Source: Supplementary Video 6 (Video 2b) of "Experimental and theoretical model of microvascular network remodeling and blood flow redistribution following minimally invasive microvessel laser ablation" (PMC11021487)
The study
The authors use a multiphoton laser to cut selected arteries and veins in the skin of living mice carrying a dorsal skinfold window chamber, then follow vessel structure and blood flow for up to 30 days and model flow in the network.

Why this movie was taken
It is one of a series revisiting the same ablation sites on different days. This one shows Region 2, where an artery running beside a large vein was ablated, on day 23 after ablation. The mouse is αSMA-DsRed/Tie2-GFP. Most of the movie is intravital bright-field microscopy, with blood appearing red; V and A presumably mark the vein and artery. Brown material marks ablation sites. Arrowheads and arrows are added by the authors. Toward the end the view switches to the DsRed channel, which reports smooth muscle cells. Single panel; frame interval and scale are not stated.

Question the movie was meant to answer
What do the vessels and blood flow around the ablated artery look like at this time?

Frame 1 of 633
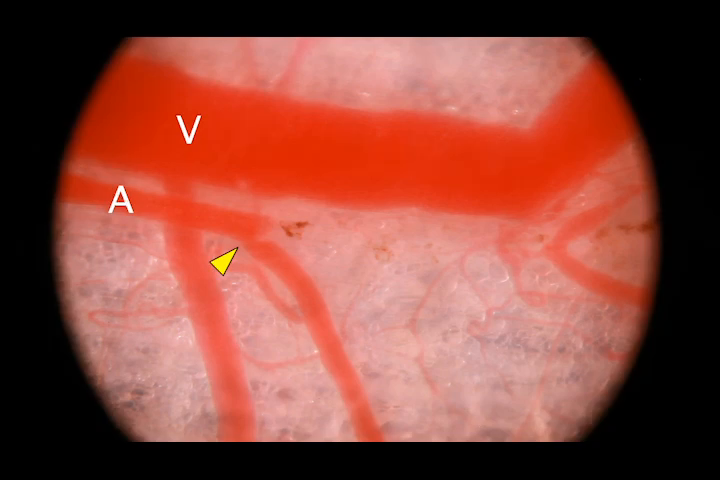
In this living mouse skin, an arteriole and a large venule run as a pair. The artery's smooth muscle-wrapped wall sets resistance and feeds side branches and capillaries, which drain through thin-walled venous tributaries. Cutting the artery removes a supply route, so downstream tissue depends on blood arriving through other branches, and the altered pressure and wall shear can drive vessels to widen, regress or re-route. The movie asks what this network has become by day 23.

The artery has not visibly rebuilt its straight course along the vein. It carries blood up to the arrowhead, where its blood column continues into a branch heading away from the vein, while no comparable trunk spans the tissue between the brown ablation marks. Beyond that gap, a forked vessel still holds blood, with finer, winding vessels around its apex; these could be collaterals supplying the isolated segment, though their connections are not resolved. The vein is wide and filled, and a broad vessel passing across the artery's path is probably its tributary. Thin capillaries thread among rounded cells, probably adipocytes, so the tissue retains a microvascular bed. Haemoglobin provides the contrast, so this frame shows which vessels contain blood, but not whether or which way it flows.

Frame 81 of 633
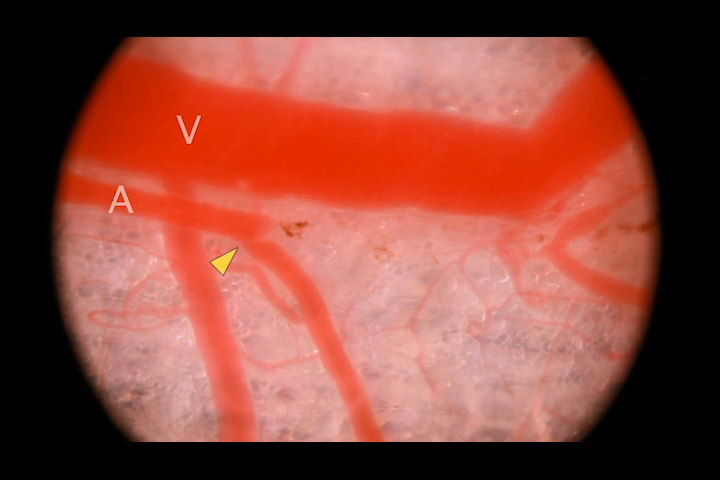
Blood is flowing on the far side of the cut. In the forked vessel beyond the gap, faint streaks of red cells run toward the apex along the arm farther from the vein, then away from it along the arm nearer the vein. The isolated segment is therefore perfused from outside this view, probably through a collateral, and the fork acts as a hairpin turn in one route rather than a dead end.

None of the large vessels changes calibre, so tone is steady. The broad vessel crossing the artery carries blood toward the vein, faster at its centre than near its walls, as a venous tributary should. The slender vessel beside the branch carries red cells away from the branch, so it is a side branch rather than a bypass rejoining it.

The artery and branch look uniform, so the direction of flow between them cannot be read. In the artery's blunt end, blood creeps outward along the wall nearer the vein, turns at the tip and returns along the opposite wall, so this pouch is slowly stirred rather than stagnant.

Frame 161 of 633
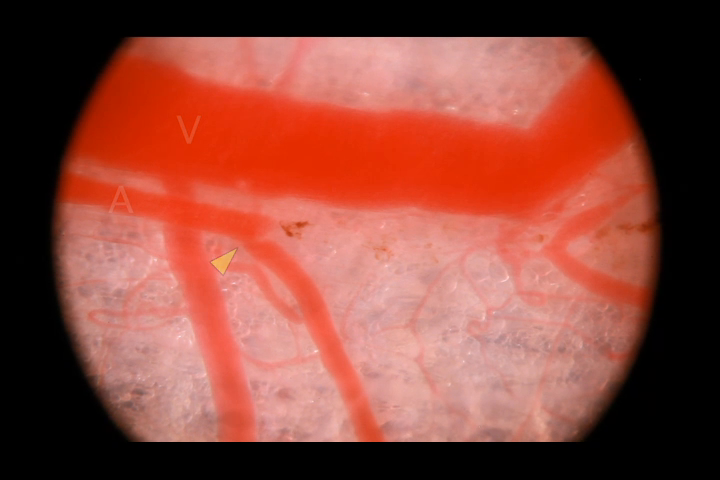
The vessels again hold their calibre and blood filling: neither the artery, its branch nor the vein visibly constricts, dilates or empties, and no new blood column appears beyond the artery's blunt end. Stable width argues against strong vasomotion in the arterial smooth muscle during this interval, though a slow rhythm or a small change in tone could be missed.

Drainage is readable. The broad vessel crossing the artery reaches the vein's edge and its blood keeps moving that way, so it is a venous tributary passing the artery at another depth. Capillaries feed it: red cells in the curved vessel below the slender one creep toward its edge, and those in one limb of the hairpin loop on its other side also run toward it. The artery's branch and a working drainage route therefore lie side by side. Within the gap itself, a very fine vessel carries red cells slowly toward the brown mark beside the artery's blunt end; where they go next is hidden.

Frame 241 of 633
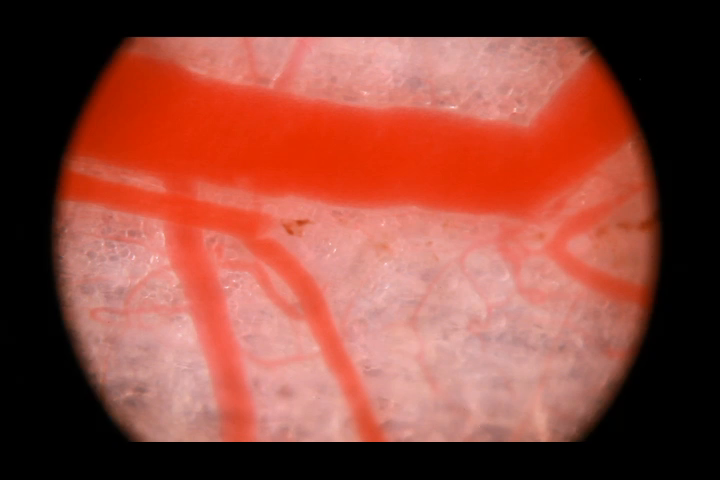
The vessels again keep their calibre and blood filling, and the artery still ends bluntly beside the ablation mark. The finest vessels near the fork look paler by the end, while the rounded, probably fat, cells beside the artery sharpen. This is a shift in focal depth, so it should not be read as capillaries emptying.

With the arrowhead gone, the slender vessel can be traced from its junction at the branch's wall toward the venous tributary, and red cells in it keep moving in that direction, away from the branch. A hair-thin vessel emerges in line with it on the tributary's other side, so it most likely passes beneath the tributary to supply the looping capillaries there. A direct arteriovenous link, which would let blood skip the capillaries, cannot be excluded because the crossing itself is hidden.

In the fork, blood still enters by the arm farther from the vein and leaves by the other, so the far segment's reversed supply is steady over this recording.

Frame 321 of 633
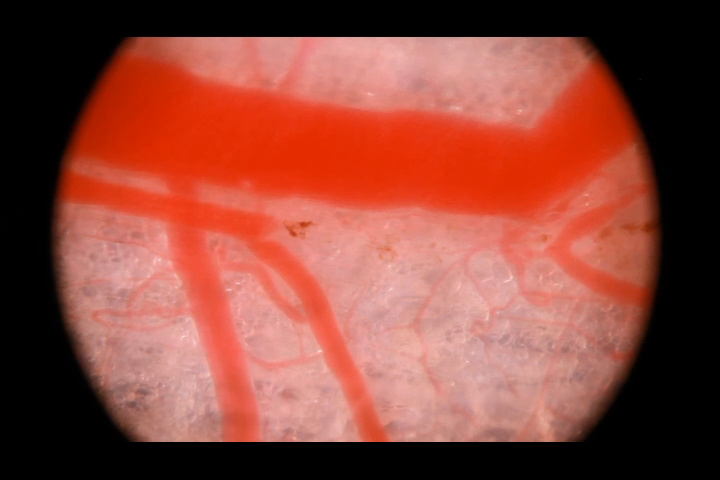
The tissue beyond the cut artery keeps a blood-filled capillary bed, and more of it can be traced as the focus moves to another depth. Fine vessels near the fork curve around rounded, probably fat, cells, and long, thin capillaries extend from them across the tissue. They sharpen together with the cell outlines, so they were already there rather than newly grown or opened. No arterial trunk comes into view between the brown marks, making it less likely that a rebuilt one was simply out of focus. Exchange vessels have therefore persisted or regrown without the direct route.

The whole tissue slides sideways in this interval, which blurs flow in the finest vessels, but red cells still stream toward the apex along the fork arm farther from the vein. Beside the artery's branch, a hair-thin vessel joins the lower end of the slender vessel to the curved capillary beneath it. That capillary leads toward the venous tributary, so this looks like a short route from artery through capillaries to venule. The large vessels keep their calibre.

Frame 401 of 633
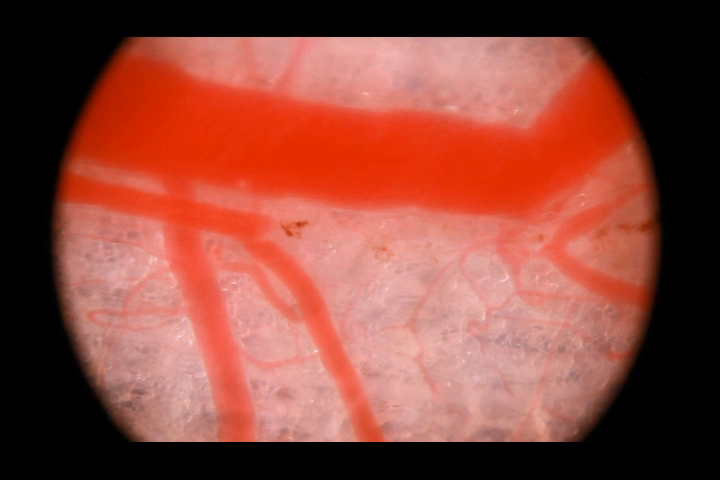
The network stays in the same stable state: the artery, its branch, the vein and the tributary keep their calibre, and no blood column advances from the artery's blunt end into the gap. The vessels shift slightly together with the surrounding cells, so this is tissue or stage movement rather than constriction or re-routing.

With the tissue steadier again, capillary flow can be followed. Red cells in the curved capillary beneath the slender vessel move to the tributary's edge, and those in one limb of the hairpin loop also run toward the tributary, so it is collecting capillary blood as a venule does. Supply for the curved capillary comes at least partly from the branch: the slender vessel carries cells away from it, and the fine link at its lower end leads down into the capillary, although that link is faint.

Near the fork, the finest vessels carry blood toward the vein and away from the tissue, suggesting a second drainage route there. A paler patch low in the branch stays in place, so it is not a moving plasma gap, and flow in the artery and branch remains unreadable.

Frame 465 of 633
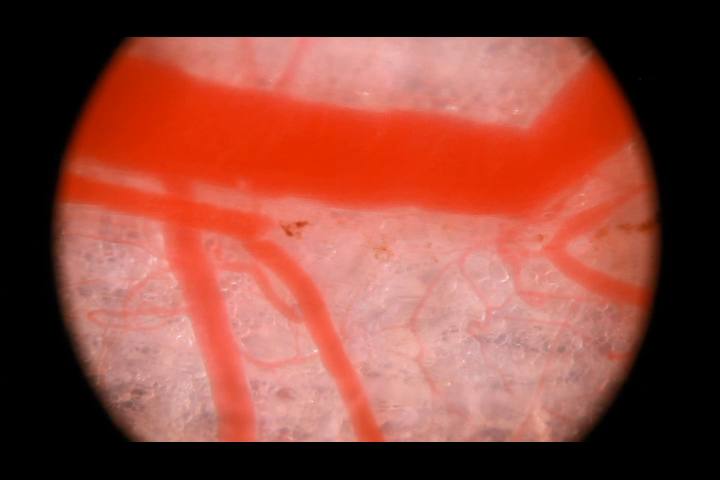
The network remains steady: the artery, its branch, the vein and the tributary keep their calibre, and no blood column enters the gap past the artery's blunt end.

The fine vessels between branch and fork now reveal how this tissue is drained. The long capillary running between the fat-like cells carries red cells slowly toward the vein, and a thin twig from the side of the branch carries cells into it. Two neighbouring capillaries also flow toward the same place, a pale meeting point of fine vessels between the fork's apex and the vein, which probably empties into the vein. Blood from the surviving side may thus cross part of the gap through capillaries, although the twig's own source is not resolved, and it ends in a collecting point rather than visibly filling the fork.

The fork has its own supply: red cells still come in along the arm farther from the vein and leave along the other. In the fine vessel just beyond the ablation mark, cells continue to creep back toward the artery's blunt end. Flow in the artery and branch themselves still cannot be read.

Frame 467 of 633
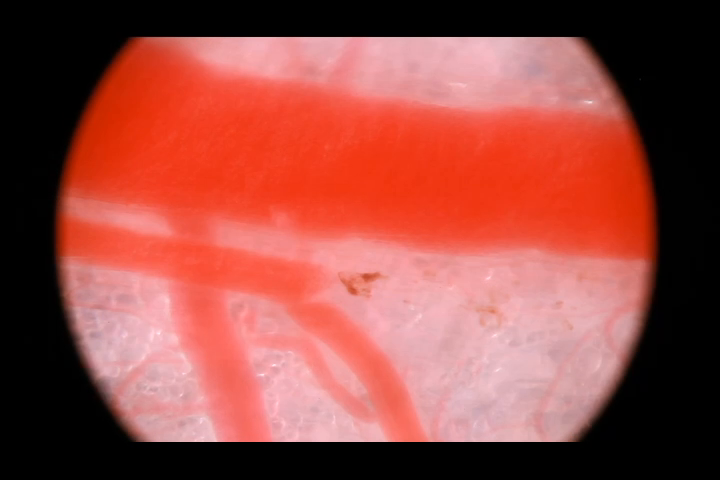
The network has not reorganised: the recording cuts to a closer view, and the artery, its branch, the vein and the distances between them all enlarge together, so none of the vessels has dilated. The fork and much of the far capillary bed simply fall outside this view.

The artery now shows a short stump beyond the branch's mouth, where its blood column thins and fades just short of the ablation mark. This fits a closed pouch, although the tip could also dip out of focus. No trunk crosses the tissue beyond.

The slender vessel's lower end lies against the branch's wall and its upper end nears the venous tributary, as expected for a side branch that leaves the branch and passes beneath the tributary. Faint streaks over the vein lie obliquely across it rather than along it, so they are poor candidates for streams of red cells and more likely come from its wall or from image texture.

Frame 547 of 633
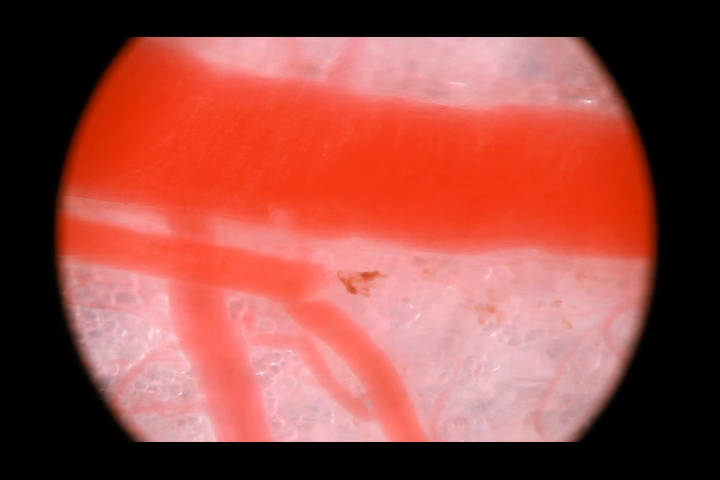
The artery's old course still carries no blood-filled trunk, but it is not bloodless. The authors' arrows briefly mark the gap, and near the first of them a very fine vessel just beyond the ablation mark carries red cells slowly back toward the mark and the stump. Whether it empties into the stump or into another vessel hidden by the brown deposit cannot be seen. Near the second arrow only faint lengthwise streaks appear, with no movement I can follow; these could be collagen, wall remnants or very fine vessels. Such a narrow channel could not replace the lost trunk.

Within the stump, blood keeps turning over slowly: outward along the wall nearer the vein, across the tip and back toward the branch's mouth. The pouch therefore stays in exchange with the main stream instead of stagnating. The slender vessel still carries cells away from the branch.

The streaks over the vein keep the same pattern throughout, so they give no evidence about its flow. The artery and branch remain too uniform to read, and all large vessels keep their calibre.

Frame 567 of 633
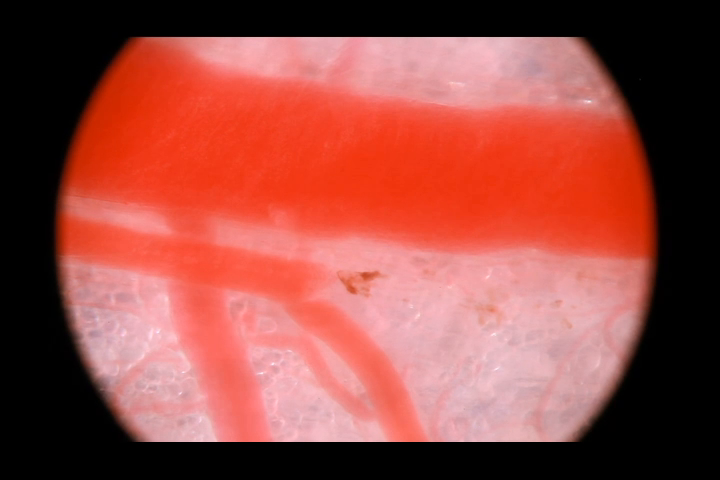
The network stays in its steady state. The stump remains closed just short of the ablation mark, no blood column enters the gap, and the artery, its branch, the vein and the tributary keep their calibre. Arterial tone therefore shows no visible change in this short interval.

The oblique streaks over the vein stay where they were, along with its wall and the neighbouring fat-like cells. They are therefore fixed features of the wall or the image, not red cells passing through. The artery and branch also look uniform, so the branch's role as an outlet remains an inference: the same filling would be seen if blood ran from the branch into the artery.

Where the artery crosses the tributary, both outlines continue and the overlap looks denser, as expected if two separate blood columns are stacked at different depths. That supports a crossing rather than a direct arteriovenous junction there, although a hidden connection cannot be excluded.

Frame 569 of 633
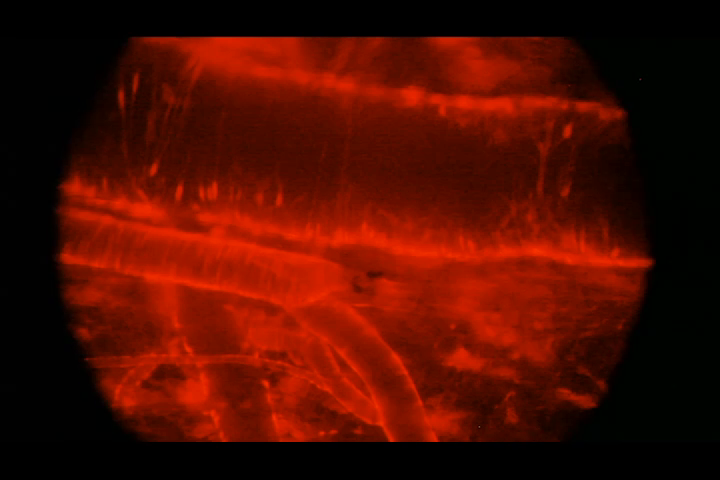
The artery's contractile wall ends with its blood column. The channel switch to DsRed now shows smooth muscle cells as closely spaced hoops around the trunk, and the coat continues into the branch with bright margins. At the stump the hoops give way to smoother signal that tapers near the ablation mark, consistent with a healed, closed end. No muscle-coated tube spans the gap, so an empty but intact arterial wall there is unlikely; only a thin labelled thread runs a short way in from the corner of the branch. The diffuse patches could be myofibroblasts, out-of-focus cells or autofluorescence.

The vein carries only scattered labelled cells, some branched or spindle-shaped, mostly running across its axis. The tributary has similarly patchy margins, as expected of a venule.

The slender vessel has labelled margins and meets the branch wall, which fits an arteriolar side branch. Near it, a hair-thin labelled strand crosses the tributary, but no distinct blood column followed this course in the bright-field view just before. It could be a narrow or closed arteriole, or labelled cells that do not enclose blood.

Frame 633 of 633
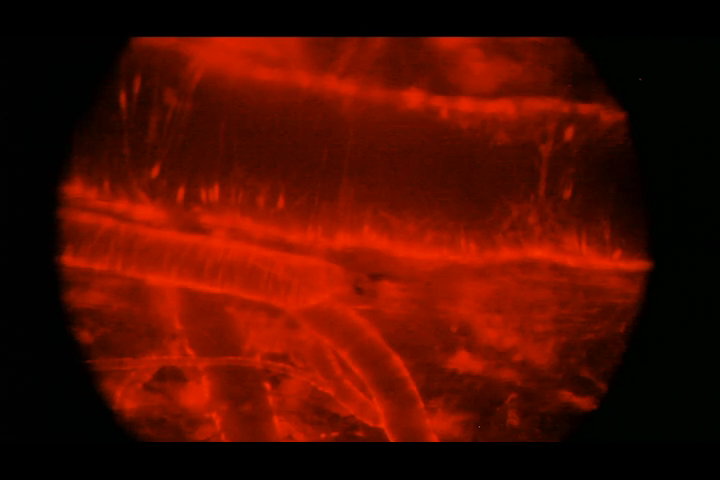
The artery's muscle coat holds still: its hoops keep their spacing and the trunk keeps its width to within a few percent, so the smooth muscle shows no visible contraction or relaxation. Small shifts carry vein, artery and surrounding tissue together, as breathing or stage movement would. The labelled cells on the vein also stay in place, as expected for mural cells fixed to its wall.

The fine strand crossing the tributary shows paired labelled margins along part of its length, so it is probably a narrow muscle-coated tube. It runs alongside the slender vessel and meets it close to the branch, but it is separate from the slender vessel's blood-filled upper course. It may therefore be a small arteriole holding little blood; overlap could also mimic the join.

By day 23, then, the artery persists as a muscle-coated trunk and branch with a closed stump, and no muscular trunk has been rebuilt across the gap. Unmuscled capillaries there escape this reporter, and DsRed does not show flow.

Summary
An artery lined with smooth muscle normally distributes blood through side branches to capillaries, and venules return it to the vein. Cutting it leaves the tissue dependent on remaining branches and collaterals.

Here, 23 days after the cut, structure is stable and much of the network is flowing. All large vessels keep their calibre. Beyond the gap, red cells enter the fork along the arm farther from the vein and leave along the other (frames 1 to 465), so the isolated segment is perfused from outside the view. The broad vessel crossing the artery carries blood to the vein and collects from capillaries. The slender side vessel carries blood away from the artery's branch.

The artery ends in a stump where blood turns over slowly (frames 1 to 239 and 401 to 567). In the DsRed view (frames 569 to 633), smooth muscle hoops wrap the trunk up to the stump and the coat continues into the branch, but no muscular tube spans the gap.

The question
The movie answers this largely. The artery has not rebuilt its direct trunk. Against the day 6 movie of this region, its junction with the branch is wider, no longer pinched, and less steep, so this connection has remodelled.

Flow is readable in the fork, tributary, slender vessel and many capillaries. Capillaries between branch and fork flow toward a collecting point beside the vein (frames 1 to 239 and 323 to 465). In the gap, a very fine vessel carries red cells toward the ablation mark beside the stump (frames 1 to 231, 361 to 567). Flow in the artery, its branch and the vein cannot be read, so whether the artery feeds the branch or receives blood from it is unknown. Streaks over the vein are fixed and show no flow.

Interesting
The fork makes a hairpin around the apex, a pattern expected if a collateral feeds the severed artery backward. I am confident of the direction in both arms, and the day 30 movie shows them muscle-coated, as arteries are. The source lies outside this view; following it with injected fluorescent tracer would test this.

The gap capillary runs toward the stump, not away from it. Confidence in the direction is high, but its outlet is hidden by the brown deposit. Three-dimensional Tie2-GFP imaging could show whether it joins the stump.

At the stump, distinct muscle hoops give way to smoother, tapering DsRed signal (frames 569 to 633). The muscle may have reorganised into a sealing cap, though focus could mimic this. A thin tube with paired labelled margins also crosses the tributary without a distinct blood column in bright field; it may be a narrow arteriole. Confidence in both is moderate, and optical sections would help.

